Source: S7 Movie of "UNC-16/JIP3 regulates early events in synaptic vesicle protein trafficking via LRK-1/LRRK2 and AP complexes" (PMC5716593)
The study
The authors film fluorescently tagged synaptic vesicle proteins in neurons of living C. elegans and compare wild type with mutants in trafficking genes, to ask how the transport carriers that leave the neuronal cell body are formed. One of these genes is unc-101, which encodes the μ-chain of the AP-1 adaptor complex.

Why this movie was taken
It extends observations made in a touch receptor neuron (PLM) to another neuron type. It shows motor neurons of an L4-stage unc-101(m1) mutant expressing GFP::RAB-3, a marker of synaptic vesicle protein carriers. Single greyscale panel; bright signal is GFP::RAB-3. For time-lapse imaging, worms were anaesthetised in levamisole and filmed on a spinning disc microscope. The caption gives 5 frames per second for 3 min at 100X, but the file has 413 frames, so its true duration is unsure. No clock or scale bar is visible; which end faces the cell body is not stated. There is no wild-type panel.

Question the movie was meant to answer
What do GFP::RAB-3-marked compartments look like in motor neurons of this mutant, and how do they behave over time?

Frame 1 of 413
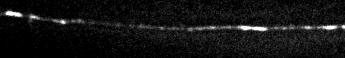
A motor neuron process runs across the field, with GFP::RAB-3 marking the membranes that carry synaptic vesicle proteins. RAB-3 is a small GTPase that sits on these membranes through a lipid anchor. From other work, synaptic vesicle proteins are made in the cell body, sorted at the Golgi into carriers, and hauled along axonal microtubules, mainly by the kinesin UNC-104/KIF1A, to presynaptic sites. AP-1 is a clathrin adaptor that selects cargo and helps shape carriers at the trans-Golgi and endosomes. This worm has a mutated μ-chain, so the movie asks what carriers form, and how they move, when that step is impaired.

At the outset, RAB-3 is unevenly distributed: several intense, elongated stretches are separated by small puncta and dim segments of neurite. In the close-up, one stretch is several times longer than it is wide and ends abruptly before a dim gap, with a smaller compartment beyond it. Such stretches could be single tubular carriers, probably from failed sorting or fission, but they could also be rows of unresolved vesicles or vesicle clusters at en passant synapses. A still cannot separate these; an elongated object travelling as one unit would favour a carrier. Transport direction is unknown, and there is no wild type for comparison.

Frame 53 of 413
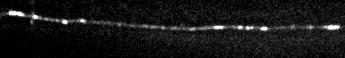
The long RAB-3 stretch comes apart, and one piece is carried off along the neurite. It first opens into two compartments. The one nearer the long dim middle of the process creeps that way, lengthens and divides at about frames 36–40. An elongated piece, roughly twice as long as it looks wide, then heads into the dim segment, covering about its own length between frames 44 and 53. Three compact compartments stay behind, almost in place.

Moving as one unit suggests a membrane carrier pulled by a microtubule motor, so at least part of this stretch was mobile cargo rather than a fixed synaptic cluster. Motor pull on a tubule anchored elsewhere could stretch and split it; separation of carriers that merely touched, or uncovering of resident puncta, would look the same.

Traffic also runs the other way. Two small, dim puncta set out from near the compartment where a thin, steep process meets the neurite, at about frames 22–40. By frame 53 the first is well into the dim segment, moving three to four times faster than the elongated piece. Both directions are therefore in use, but which is UNC-104 and which dynein is open, since the cell-body end is unknown. The large compartments near both ends stay put.

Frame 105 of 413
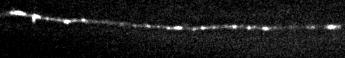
The elongated RAB-3 carrier meets small, fast carriers coming the other way, so this axon moves synaptic vesicle membrane in both directions at once. It travels as one unit along the dim segment, then slows to about half its pace from frame 96 as it nears a small stationary compartment. It passes straight over another stationary punctum, which remains in place. This strengthens the case for motor-driven membrane rather than a fixed synaptic cluster.

The first of the two fast puncta pauses briefly at that stationary compartment, then runs into the elongated carrier at about frame 76. A small compartment then emerges behind the carrier and creeps on in the punctum's direction. It is most simply the same oncoming carrier, slowed after crossing, rather than a piece pulled off, although brief fusion cannot be excluded. The second punctum meets the elongated carrier by about 85 and is lost.

Of the three compact compartments left behind earlier, one now leaves in the elongated carrier's direction, so it was paused rather than permanently anchored. A RAB-3 spot comes along the thin steep process and reaches the junction at about frame 94. By 100 the signal lies in a short stub on the opposite side of the neurite. The spot probably crossed over the neurite rather than entering it.

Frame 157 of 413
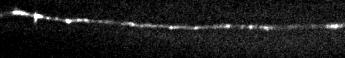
Carriers continue to pass each other in opposite directions. The long RAB-3 carrier regains its pace, so the slowing near the small compartment was brief. It passes over that compartment, leaves it in place, and travels deeper into the dim segment. It moves slightly more slowly between about frames 131 and 148 and then speeds up. Sustained one-way travel with changes of pace fits a microtubule motor team, with motors probably detaching or meeting obstacles. As the carrier overruns a second stationary punctum, a weaker punctum remains in about the same place. The carrier may have taken some of its membrane, but loss is not proven. By frame 157 the carrier looks fainter and tapered, although its length has not clearly changed; stretching or focus could explain this, so fission is not shown.

The small compartment that emerged behind the carrier waits until about frame 112, then darts away in the opposite direction. It crosses the compartment that had left the group of three by about 119, passes the next resident, and comes to rest beside the last compartment of that group by about 136. Rapid runs broken by long stops show that compact carriers here also pause.

The compartment it crossed only creeps onward. The spot that came in along the steep process stays in the stub beyond the junction, and the large end compartments stay put.

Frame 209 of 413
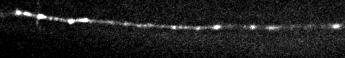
The long RAB-3 carrier keeps running in its original direction in bursts: quick until frame 174, almost halted to 183, then moving again, as expected if its motors let go and re-engage. It remains one elongated body of about the same length, so the dimming at frame 157 did not begin a lasting break-up. By frame 200 it overlaps a small stationary compartment, and by 209 the two form one stretch reaching the next large compartment. They could be fusing or merely unresolved, so a long stretch in a still need not be one tubule.

Opposite traffic resumes: the small carrier resting beside the last compartment of the former group leaves it at about frame 168 and runs on toward the large compartment beyond, fading by about 184. From that same region a broad, dim, elongated body comes the first carrier's way and reaches the group's last compartment by about 205. The compartment that earlier left the group stays put until about 192, then sets off the same way, so its stop was a reversible pause.

A spot of similar brightness to the earlier one runs rapidly out along the steep process at frames 167–172, as the stub beyond the junction dims. It was probably the same carrier reversing, which argues against delivery into this axon. The large stretch beyond the junction resolves into two compartments, by division or separation of neighbours.

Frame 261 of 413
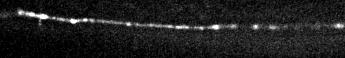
The long RAB-3 carrier most likely runs past the next large compartment and reaches the one at the junction with the steep process. It leaves the small stationary compartment behind, so the long stretch at frame 209 was overlap rather than lasting fusion. By frame 218 the large compartment is longer and brighter. At 226 an elongated body of similar size emerges on its far side, while the compartment stays put. Passing without obvious loss fits carriers on separate microtubule tracks; a brief fusion, with a different piece released beyond, would look similar. The carrier abuts the junction compartment by 244 and is no longer separate by 252. By about 260 signal bridges the gap between that compartment and its neighbour beyond, as expected if the carrier, or a piece of it, is moving on.

The broad, dim body from the other end follows the first carrier's route. It leaves the last compartment of the former group at about frame 220 and reaches the middle one by about 232. Two bodies come out beyond that resident, one by about 240 and one by about 252, each longer than wide. The broad body may have divided, or may always have been two carriers travelling close together. By 261 the first has reached the compartment that had left the group and since stopped, and the second lies just behind it. Cargo thus keeps arriving from the same side.

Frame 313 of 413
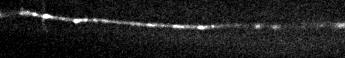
Two RAB-3 carriers from the other end move through the parked compartment, and the first carrier most likely leaves the field beyond the junction. The leading newcomer merges with the parked compartment at about frame 262 and signal emerges ahead of it by 270. It brightens as it overruns a resting stretch by about 287, then runs into the dim segment as one elongated body, leaving a small punctum where that stretch lay. Its steady pace fits motor-driven membrane; fusion with part of the stretch or simple overlap would both fit.

The second newcomer merges with the parked compartment by 270. The lengthened compartment then creeps in the same direction until about 296 and stops where a small punctum had sat, so it was paused cargo rather than a permanently anchored synaptic cluster. From about 299 a stretch extends forward from it, and by 309 a separate elongated body lies ahead. This could be fission under motor pull, or the second newcomer emerging from its overlap. A small punctum also appears behind.

At the junction, signal fills the gap to the neighbouring compartment at about frame 264 and the gap then reopens. The neighbour next joins the end compartment at about 276, and from about 293 an elongated body leaves beyond the end compartment and passes out of view by about 312. This orderly passage, at about the first carrier's pace, suggests the carrier or a piece of it ran past all three residents, which stay put.

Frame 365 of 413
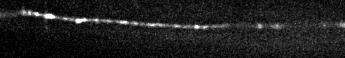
Two elongated RAB-3 carriers keep travelling in the first carrier's direction, so long, one-way carriers are a recurrent cargo in this axon. The leading one draws out after crossing a stationary compartment at about frames 328–332, and by about 340 two moving bodies can be followed. The front part reaches the large resident compartment by about 347, comes out on its far side by 352 and arrives at the junction compartment by about 364. The slower part reaches the same resident by about 358 and is held up beside it. Because both parts keep moving, division of one carrier under uneven motor pull fits better here than uncovering of a resident punctum, though two carriers that had overlapped remain possible.

The second carrier leaves a compact piece at its trailing end by frame 330, and the piece stays put. It runs on until 339, slows to 348, then advances while dimmer membrane remains behind. In both places a small stationary punctum lay in its path before it arrived, so these residues were probably uncovered rather than shed. The carrier itself remains one bright, elongated body.

The previously stopped large compartment resolves into two parts from about 338, by division or separation of neighbours. The junction compartment remains in place.

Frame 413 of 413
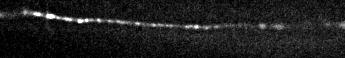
Carriers keep passing the large resident compartment near the junction without displacing it. The slower part of the leading carrier comes out on its far side at about frame 370 and reaches the junction compartment by about 383. The second RAB-3 carrier runs up steadily as a bright, elongated body, meets the resident by 389, which lengthens, and a separate elongated body lies beyond by about 398. This repeats the earlier passages and favours transit past a docked compartment, though brief fusion and release of another piece would look similar. The body then barely advances, probably pausing.

A small carrier also runs the other way through the dim segment. It appears behind the second carrier after they would have crossed, pauses at about frames 372–377, and runs on to the stretch ahead of the parked compartment by 386. Signal bridges to the parked compartment by 389. That compartment is then drawn the same way by about its own length until 397, before a smaller body continues onward and the compartment returns to its place by about 403. Brief attachment to a moving carrier, then recoil, would explain this; exchange of overlapping bodies would look similar.

By the end, this mutant axon has shown bright, elongated carriers moving mainly one way and small, dim carriers moving the other, among long-resting compartments. Without wild type, the movie alone cannot attribute carrier length to AP-1 loss.

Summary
In neurons, synaptic vesicle proteins leave the cell body in membrane carriers, which kinesin UNC-104 and dynein move along microtubules. AP-1, impaired here, helps sort cargo into these carriers at the Golgi and endosomes. In this motor neuron, GFP::RAB-3 marks elongated and compact compartments joined by dim neurite. By frame 53 (about 10 s, if 5 frames per second holds) a long stretch has split, and one elongated piece travels away as a unit. It moves in bursts, nearly halting at 174–183, most likely passes a large resident compartment by 226 and reaches the junction with the steep process by 244. The carrier, or a piece of it, probably leaves the field at 293–312. More elongated carriers follow from the other end of the neurite from about frame 184, and pass the same resident at about 352, 370 and 398. Small, dim carriers run the opposite way, the first three to four times faster (frames 22–76, with later runs at 112–136, 168–184 and 365–411). Compartments that had seemed anchored also leave. A spot on the steep process crosses the junction at 94–100, waits, and probably runs back out at 167–172. Large compartments near the junction remain throughout, probably docked or held at synapses.

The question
The movie answers this partly. This unc-101 axon contains long RAB-3 stretches and mobile carriers about twice as long as they look wide, which travel as single bodies (frames 44–96, 105–209, 296–309). Others are compact, and either stay put for long periods or make quick runs with pauses. Long carriers go mainly one way; small ones mainly the other. Carriers pause, restart, pass residents and apparently split. However, some long stretches are only overlaps, as frames 209–218 show, so length in a still is unreliable. Fusion and fission cannot be fully separated from crossing or unresolved neighbours. The same study's wild-type PLM movie shows mostly compact carriers moving both ways, but that is a different neuron, and carriers leaving the cell body can be tubular in other work (PMC11081264). Without wild-type motor neurons, a scale bar or a known cell-body end, the movie cannot show that carriers are abnormally long, attribute their length to AP-1 loss, or assign anterograde transport.

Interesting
1. Traffic is two-way but unequal: bright, elongated carriers move slowly one way, and small, dim carriers run faster the other (22–76, 112–119). Different motors, or different loads on them, could explain this. Confidence is high for the asymmetry in this axon and low for its cause. Kymographs from many wild-type and mutant axons of known polarity, plus dynein and reduced-UNC-104 conditions, would test it.

2. Moving carriers apparently pass a large resident compartment four times (218–226, 347–352, 358–370, 389–398). They may use separate microtubule tracks, or fuse briefly and release another piece. I favour passage, with moderate confidence. Photoconverting the carrier, or imaging it with an active-zone marker, would test this.

3. Elongated bodies seem to divide while moving (36–40, 332–340). Motor pull on a tubule could cut membrane that was not fully separated at its origin. Confidence is low, because crossing carriers and uncovered puncta look similar; the residues at 330–355 are probably uncovered puncta. A compartment drawn along and then returning (389–403) also hints at brief membrane contacts. A membrane-spanning cargo in a second colour and super-resolution imaging would help.

